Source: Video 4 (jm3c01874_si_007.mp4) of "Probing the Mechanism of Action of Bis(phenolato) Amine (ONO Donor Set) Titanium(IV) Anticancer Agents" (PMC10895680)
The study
The authors make a series of titanium(IV) complexes, test them on human cancer cell lines in culture, and ask how two of them (3b and 3c) act on the cells, mainly in MCF-7 (breast cancer) and HCT-116 (colorectal cancer) lines.

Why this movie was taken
It is the control without compound, MCF-7 cells in the absence of 3c, to be compared with a movie of MCF-7 cells with 3c; a similar pair was filmed for HCT-116. The match to this file rests on the order of the files and captions; no label in the frames names the cell line or treatment. Single greyscale panel of one field of cultured cells; no fluorescent marker is mentioned, and the imaging method is not given in the text available. The printed clock runs from 0d 0h 0m to 5d 0h 0m; with about 61 distinct frames this is roughly one every 2 h. Field 1.75 x 1.29 mm, scale bar 500 µm.

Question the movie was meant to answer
How do the number, shape and arrangement of MCF-7 cells change, if at all, over five days without the compound?

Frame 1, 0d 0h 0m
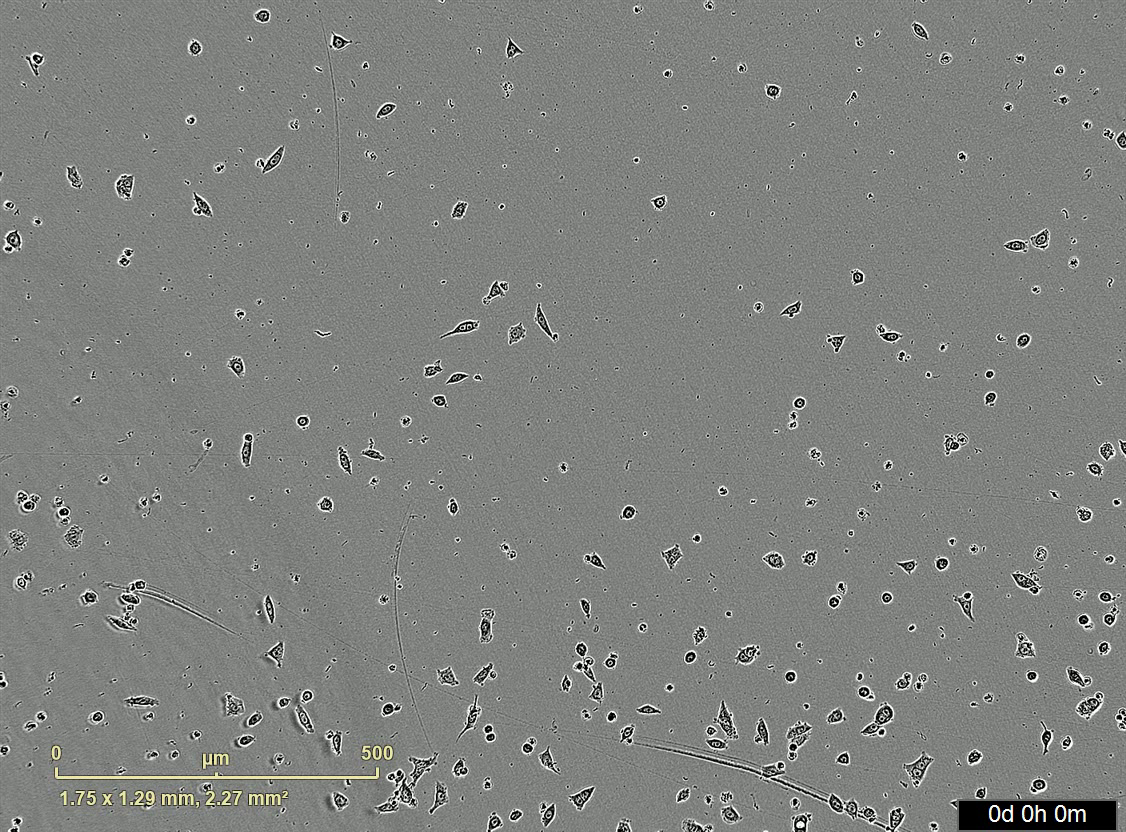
The cells are human epithelial cancer cells filmed without compound, but which line they are is unsettled. File order points to MCF-7, a luminal breast line; yet the identical recording is also deposited as an earlier file of the same set (si_005), where the other control, HCT-116, would be expected. In other work, such cells grip the substrate through integrins, spread by actin-driven protrusion, and bind neighbours through E-cadherin, so dividing cells tend to build cohesive islands. Reported cycles differ: about 16 h in HCT-116 (PMC6299096), and about 20 h between successive division waves in MCF-7 (PMC2747574).

At time zero the culture is sparse and mostly single-celled, covering about 6% of the substrate, with more cells toward the lower edge of the field. Many cells have attached and begun to spread: they are angular, spindle-shaped or edged with short protrusions, and a nucleus is discernible in some. Others remain compact and round, probably still settling after seeding, though mitotic or dying cells can look alike in a single label-free frame. Small, granular bodies among them are probably fragments of cells that died during handling. A few cells touch in pairs or small clusters, but no epithelial sheet exists yet.

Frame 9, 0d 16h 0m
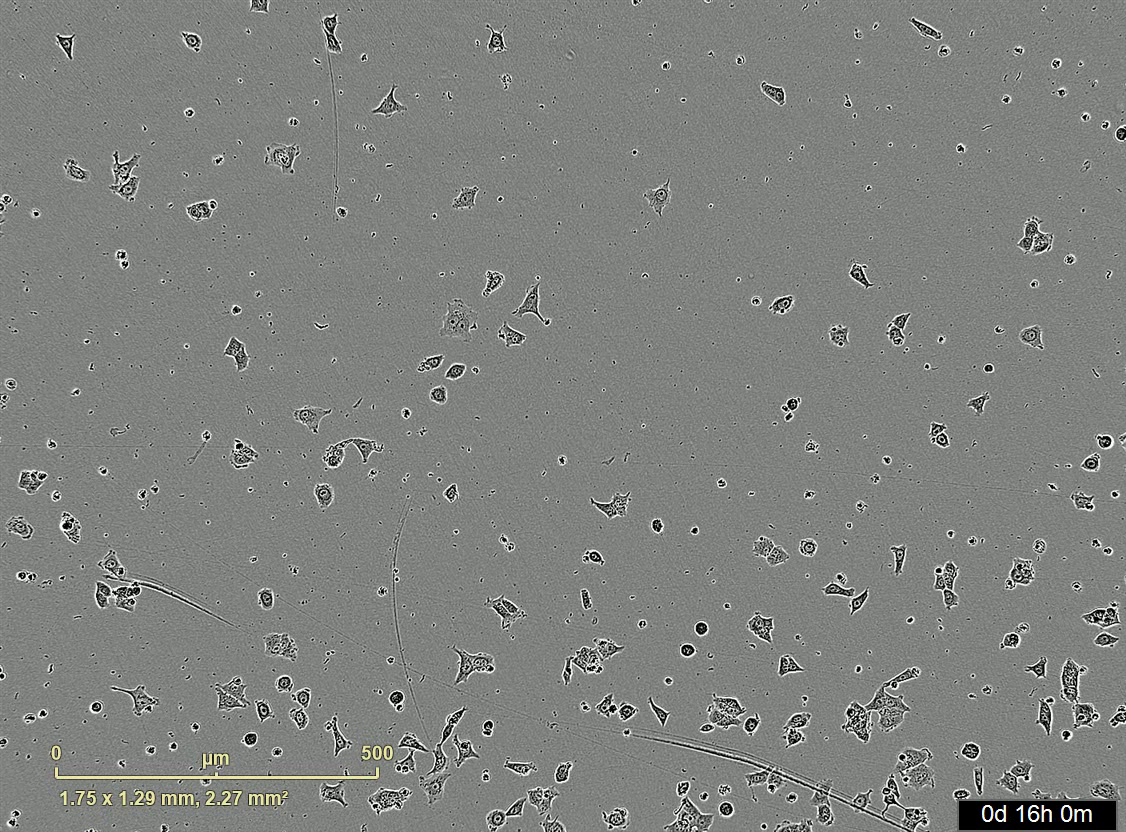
The attached cells have moved from settling into spreading and proliferation, and small islands are starting to form. Over the first hours many flatten and extend angular edges, as integrin adhesion and actin-driven protrusion would produce. Division is clear by 10 h: in the lower right, a flattened single cell becomes a tight, rounded doublet, and its daughters are spread side by side by 14 h, still touching at 16 h. Near the upper right edge, two cells that had met include one that divides, leaving a trio.

Islands therefore grow both by daughters staying together and by slow migration into neighbours. E-cadherin probably holds these contacts, though no junctions are resolved. Divisions are scattered across the field and not synchronous, suggesting cells entered at different cell-cycle stages.

Many small granular bodies stay in place without spreading, supporting the earlier reading of dead cells or fragments. Rounded cells that later spread were viable. Most substrate remains free.

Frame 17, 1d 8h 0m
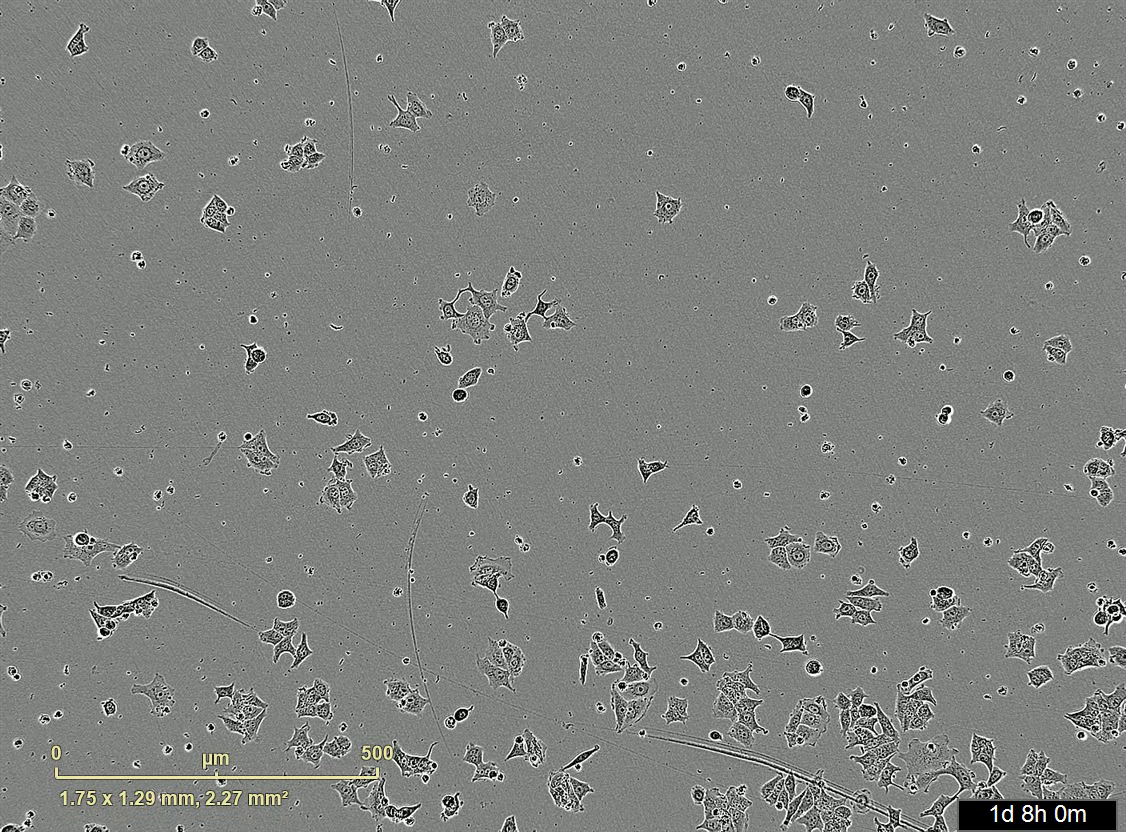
The culture is now dividing steadily, and its islands are growing from within as well as by merging. Near the right edge, two flat neighbours round up at 1d 2h; by 1d 6h both sites hold flattened cells again, apparently as small groups of daughters. This brief rounding is what mitosis would produce, as cells loosen their adhesions, divide and respread. In the upper-right island, a rounded cell sits among flat neighbours, probably in mitosis while still in contact with them.

Migration adds to this: in the lower right, two separate cells meet by 22 h, one rounds at 1d 0h, and about four spread cells occupy the site by 1d 6h. Migration also takes sisters apart: below mid-field, two touching daughters of an earlier division are joined only by a thin strand at 1d 0h and have separated by 1d 4h. Above them, a broad patch rounds into a tight triple at 1d 0h and is three loosely linked flat cells by 1d 4h.

Not all rounding is division: one cell right of centre stays compact and mostly round through these 16 h, too long for ordinary mitosis, so it is probably unattached, arrested or dying. Islands enlarge most where seeding was densest; their ragged, protrusive edges still face open substrate, so crowding is unlikely to limit growth yet.

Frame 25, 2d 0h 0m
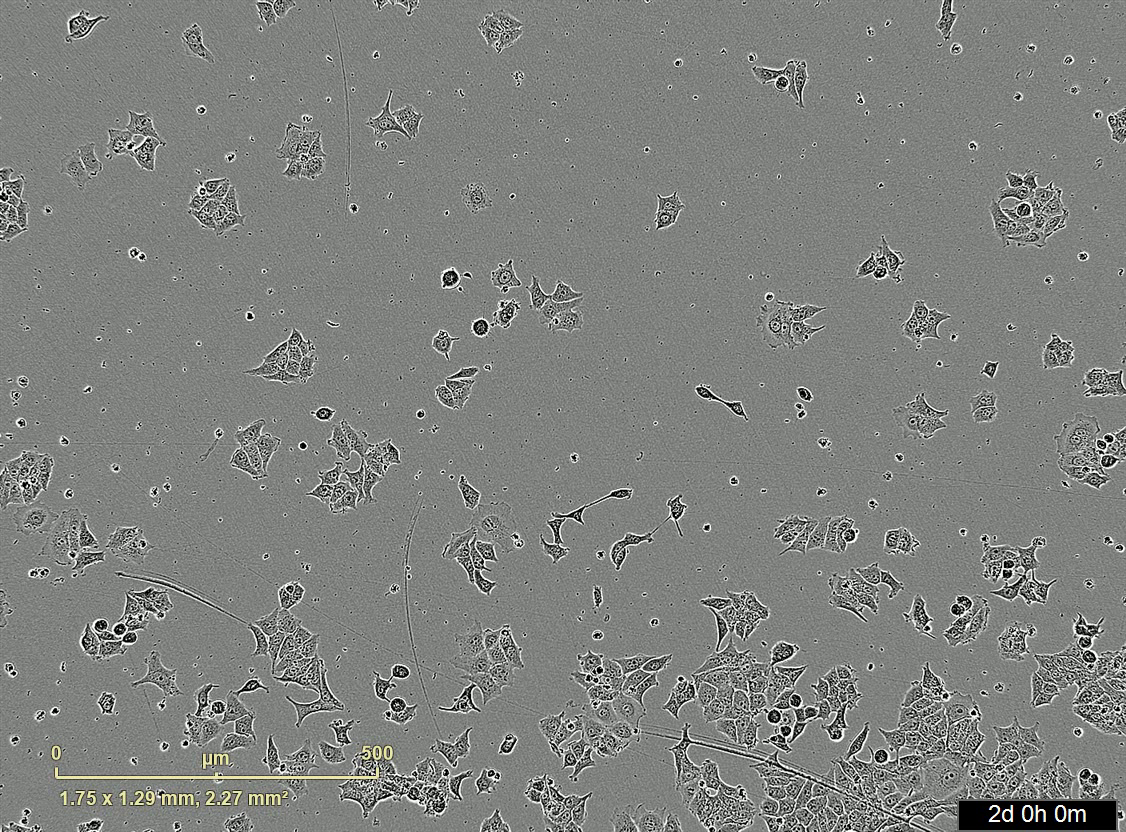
The culture is in sustained proliferation, and islands now seem to grow in bursts because cells within them divide close together. The lower-left island beside the scratch shows about six rounded cells at 1d 18h, and they are flat again by 1d 20h. A small group near the right edge rounds up at 1d 22h and has respread by 2d 0h. Such brief rounding fits mitosis, probably in related cells whose cycles are still loosely aligned; timing is asynchronous across the field but less so within islands. The upper-right island has roughly doubled.

Lone cells divide too. An isolated broad cell in the upper middle becomes two touching spheres at 1d 18h and two flat daughters by 1d 20h. Below mid-field, spindle-shaped cells round by 1d 20h, and their daughters crawl apart while still joined by long, thin strands at 1d 22h to 2d 0h. These thin chains are therefore largely sister cells, perhaps held by a residual bridge, rather than strangers that met.

In the densest lower-right region, neighbouring islands have fused into patches of closely packed polygonal cells, as cohesive epithelial cells would form. The persistently round cell right of centre has still not spread stably, which weakens mitosis further. Rounded, apparently dividing cells inside packed islands argue against crowding arresting growth yet.

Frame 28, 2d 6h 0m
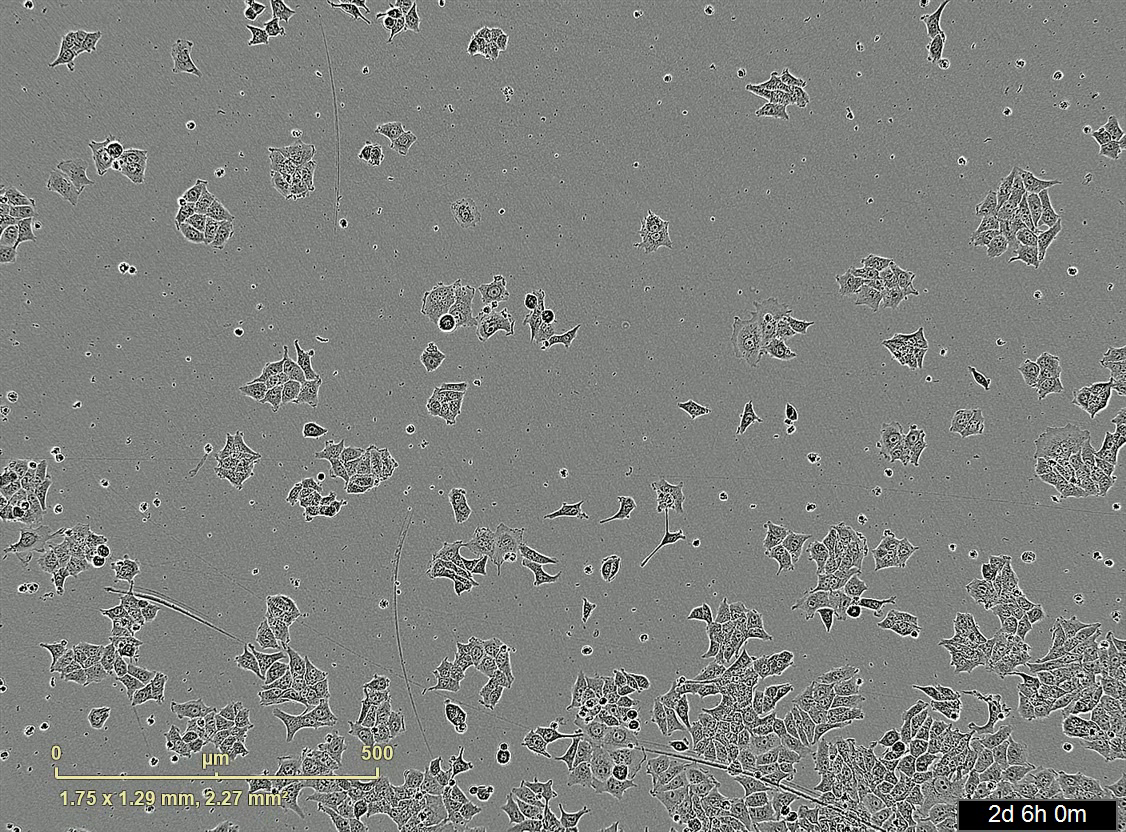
The culture is still proliferating in clustered bursts, and the full cycle of rounding and respreading now fits within about 4 h. A small island in the right half rounds into three or four spheres at 2d 2h, then flattens and is well spread by 2d 6h. Several cells below mid-field also round together at 2d 2h, and a cluster within the dense lower patch does so at 2d 4h; most soon respread. This supports mitosis among related, loosely synchronous cells.

Adhesion looks cohesive but remodels readily. In the right half, a row-shaped island parts: one end separates while the other joins the island below. The thinly tethered mid-field sisters, born around 1d 20h, lose their strand by 2d 4h and crawl on as separate cells, so daughters of lone cells do not always stay together. Other links there also come apart and re-form within hours.

Of two round cells near the centre, one gives way to flat cells by 2d 2h; the other stays round for 6 h, so it may be delayed or dying. The long-rounded cell right of centre now looks elongated, making death less certain.

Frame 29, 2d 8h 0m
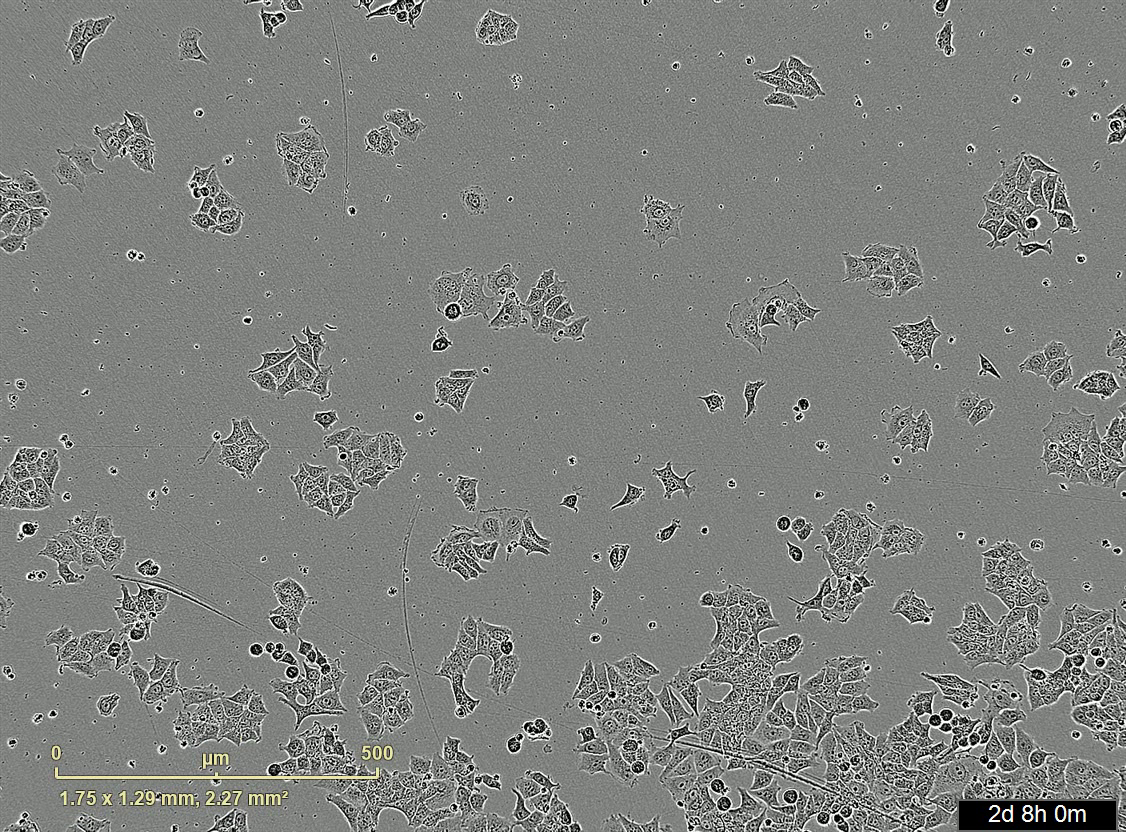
A new wave of rounding has swept several islands within 2 h, most likely another burst of mitotic entry among related cells. In the right half, a flat group of about four cells contracts into spheres and one tapered cell. Groups also round up in the lower-left island beside the scratches and in two parts of the dense lower-right region. Cells apparently rebuild their cortex and release adhesions, though daughters are not yet visible; group detachment remains possible until they respread.

Left of centre, two previously rounded cells have been replaced by extra flat cells, consistent with finished division.

Growth also proceeds by contact: two islands right of centre now touch, and a thin, curved cell in the lower right has spread broadly. The thinly tethered mid-field pair has separated, and the lower cell's long process is gone.

The long-rounded cell right of centre is round again, so its elongation did not lead to stable spreading.

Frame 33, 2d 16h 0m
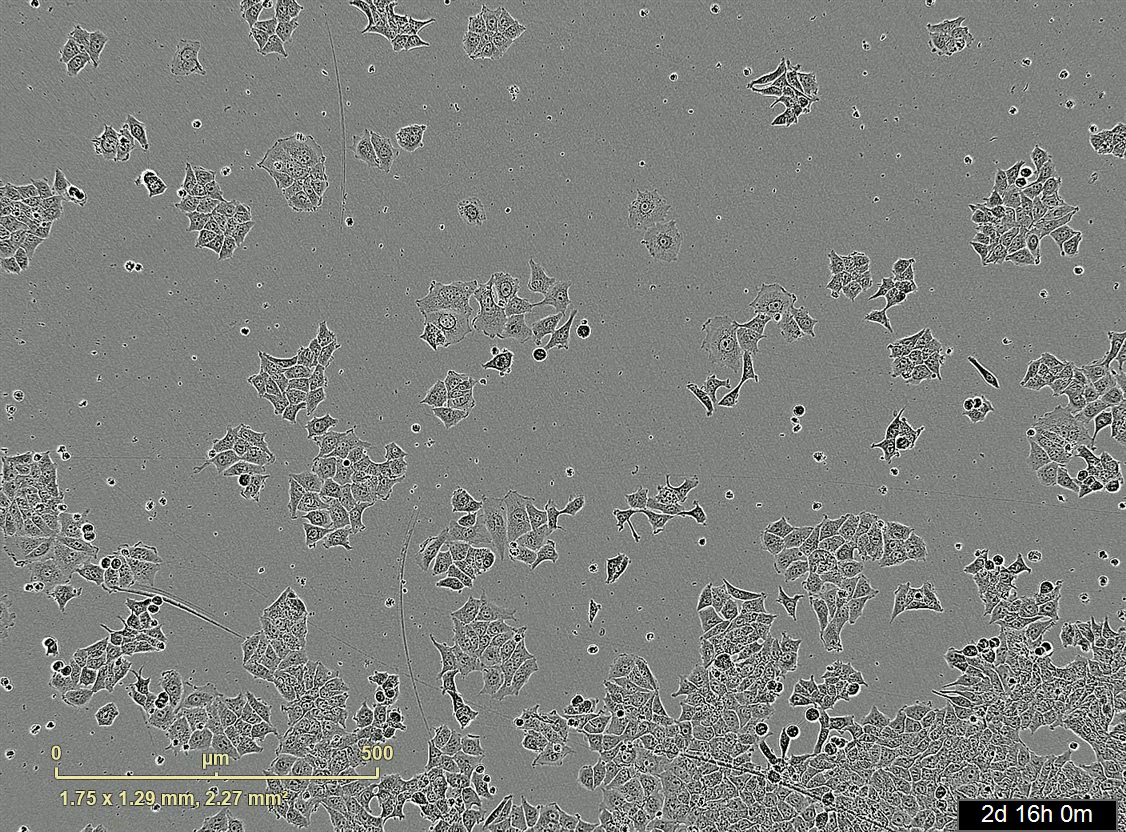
The rounding wave seen at 2d 8h now reads as mitosis rather than detachment. The contracted group in the right half is a flat island of more cells by 2d 10h, and by 2d 14h it has joined the larger island beside it. Other islands follow at different times: one in the upper right half balls up at 2d 14h and by 2d 16h has respread as two neighbouring groups, so mitotic loosening of adhesion can also split an island.

Isolated cells divide too. The two mid-field sisters born around 1d 20h, long separated, round together at 2d 10h, become small clusters by 2d 12h, then spread and reach the island above. Their cycle is therefore only about 12–16 h, and their synchrony without contact favours shared ancestry. In HCT-116, sister cycle times also correlate strongly, with a mean near 16 h (PMC6299096). Nearby scattered cells have multiplied and linked.

In the lower right, patches have fused into a nearly continuous sheet around shrinking gaps, through division and probably edge spreading. Fresh round cells there show crowding has not stopped division; slender, contracted cells beside a newly opened gap suggest local retraction. The long-rounded cell right of centre remains round, so is probably arrested or dead.

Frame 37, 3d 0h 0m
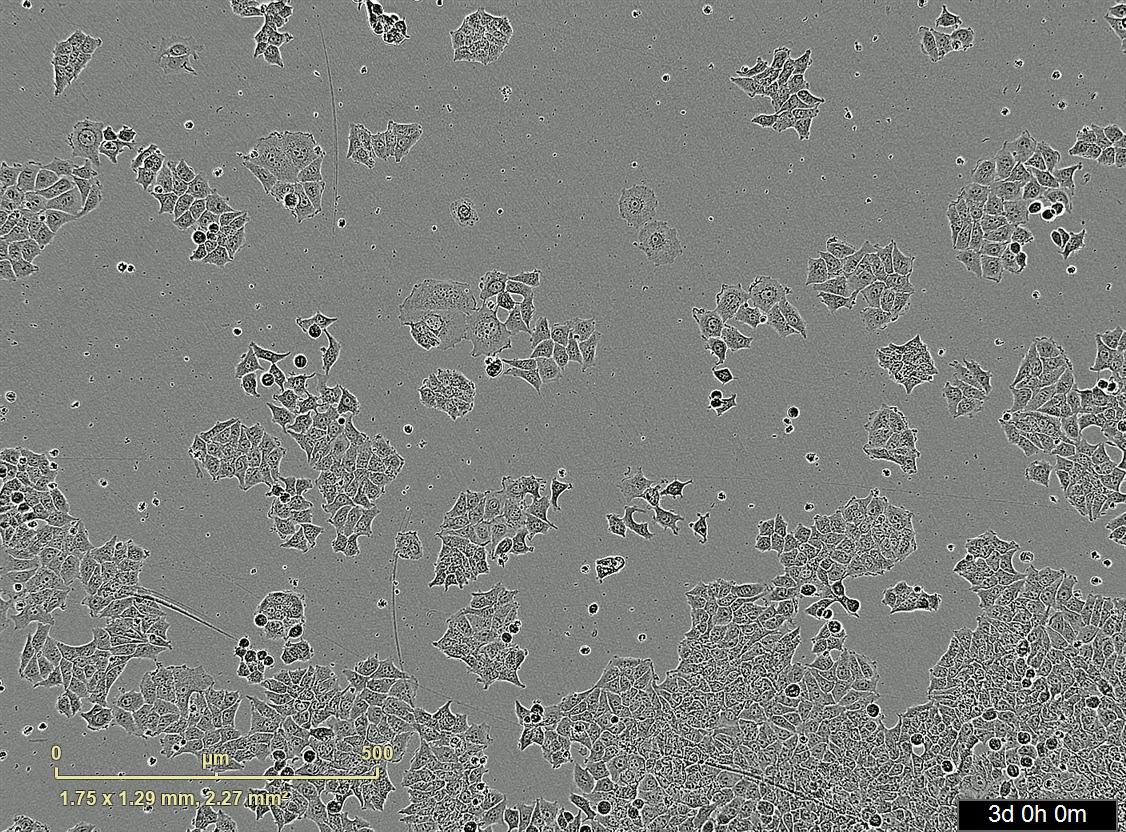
Proliferation and edge spreading have now made the densest lower-right region an almost continuous epithelial sheet. The gap opened there by 2d 16h shrinks by 2d 18h and has closed by about 2d 20h; the slender cells nearby give way to flat neighbours, so that retraction was transient. The open bay between the sheet's lobes also narrows, while scattered round cells within the sheet show that crowding has not yet stopped probable mitosis.

Islands still divide in local bursts. Several cells round at one end of the island above the sheet at 2d 22h and are small, flat neighbours by 3d 0h. The group that split around 2d 16h had rejoined by 2d 18h, so mitotic loosening need not separate islands permanently. A lone spindle cell also joins a small cluster by 2d 20h.

Growth is uneven. The two broadly spread cells in the upper middle are sisters from the division at 1d 18h, and after 30 h neither has divided again, while other cells cycle in about 12–16 h; they are slow-cycling or arrested, perhaps senescent. A smaller solitary cell to their left has stayed single since the start.

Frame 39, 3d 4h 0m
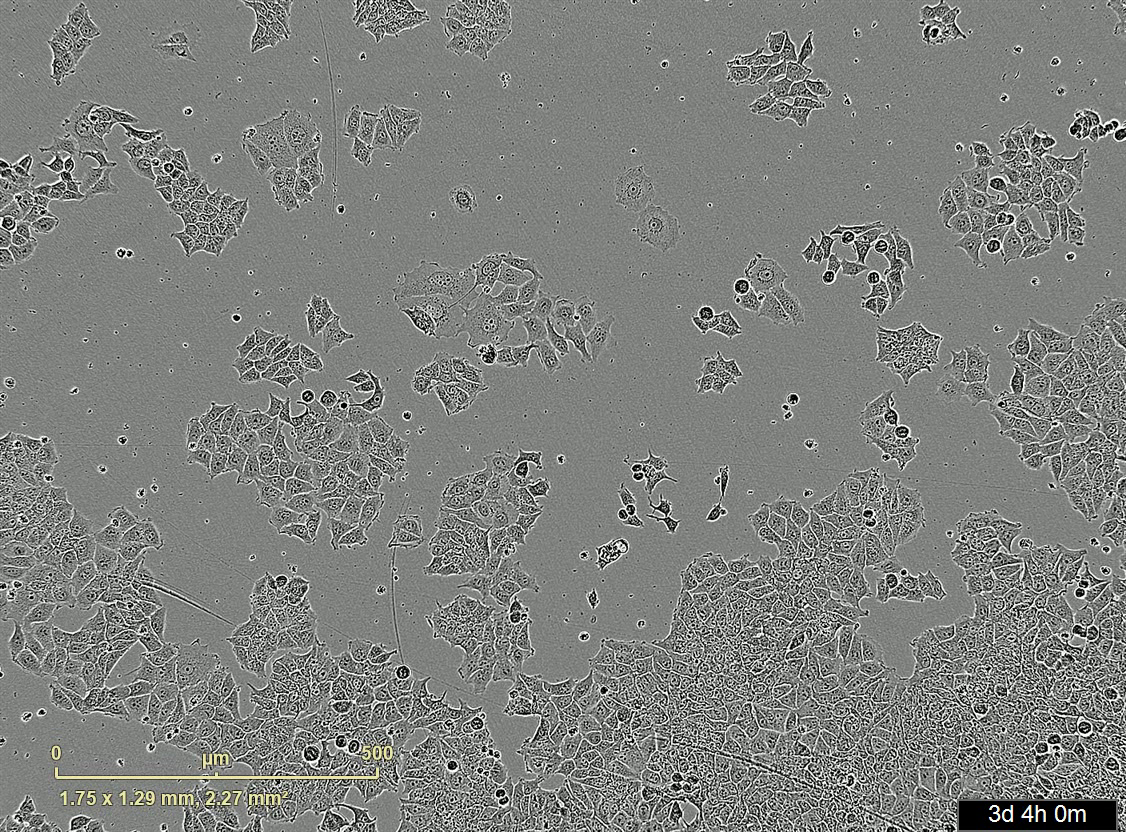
Mitotic bursts and edge spreading continue together, and the loose synchrony now extends to cells that barely touch. Below mid-field, several scattered, angular cells round into spheres and doublets by 3d 2h and are small, tapered neighbours again by 3d 4h. Shared ancestry with similar cycle lengths probably explains this better than signalling through junctions, though a local soluble cue is possible. A balled-up cluster at the top edge likewise flattens by 3d 2h into a larger island.

Rounding also loosens islands. In the upper right half, a compact island becomes an open arch of contracted cells and spheres by 3d 4h, while its left neighbour separates into two groups.

In the lower right, the slender and round cells linking an island to the sheet flatten by 3d 2h, and the two are broadly fused by 3d 4h. The adjoining bay shrinks as its margins advance, probably through division plus lamellipodial spreading. The two broadly spread upper-middle cells remain undivided, and the long-rounded cell has still not respread.

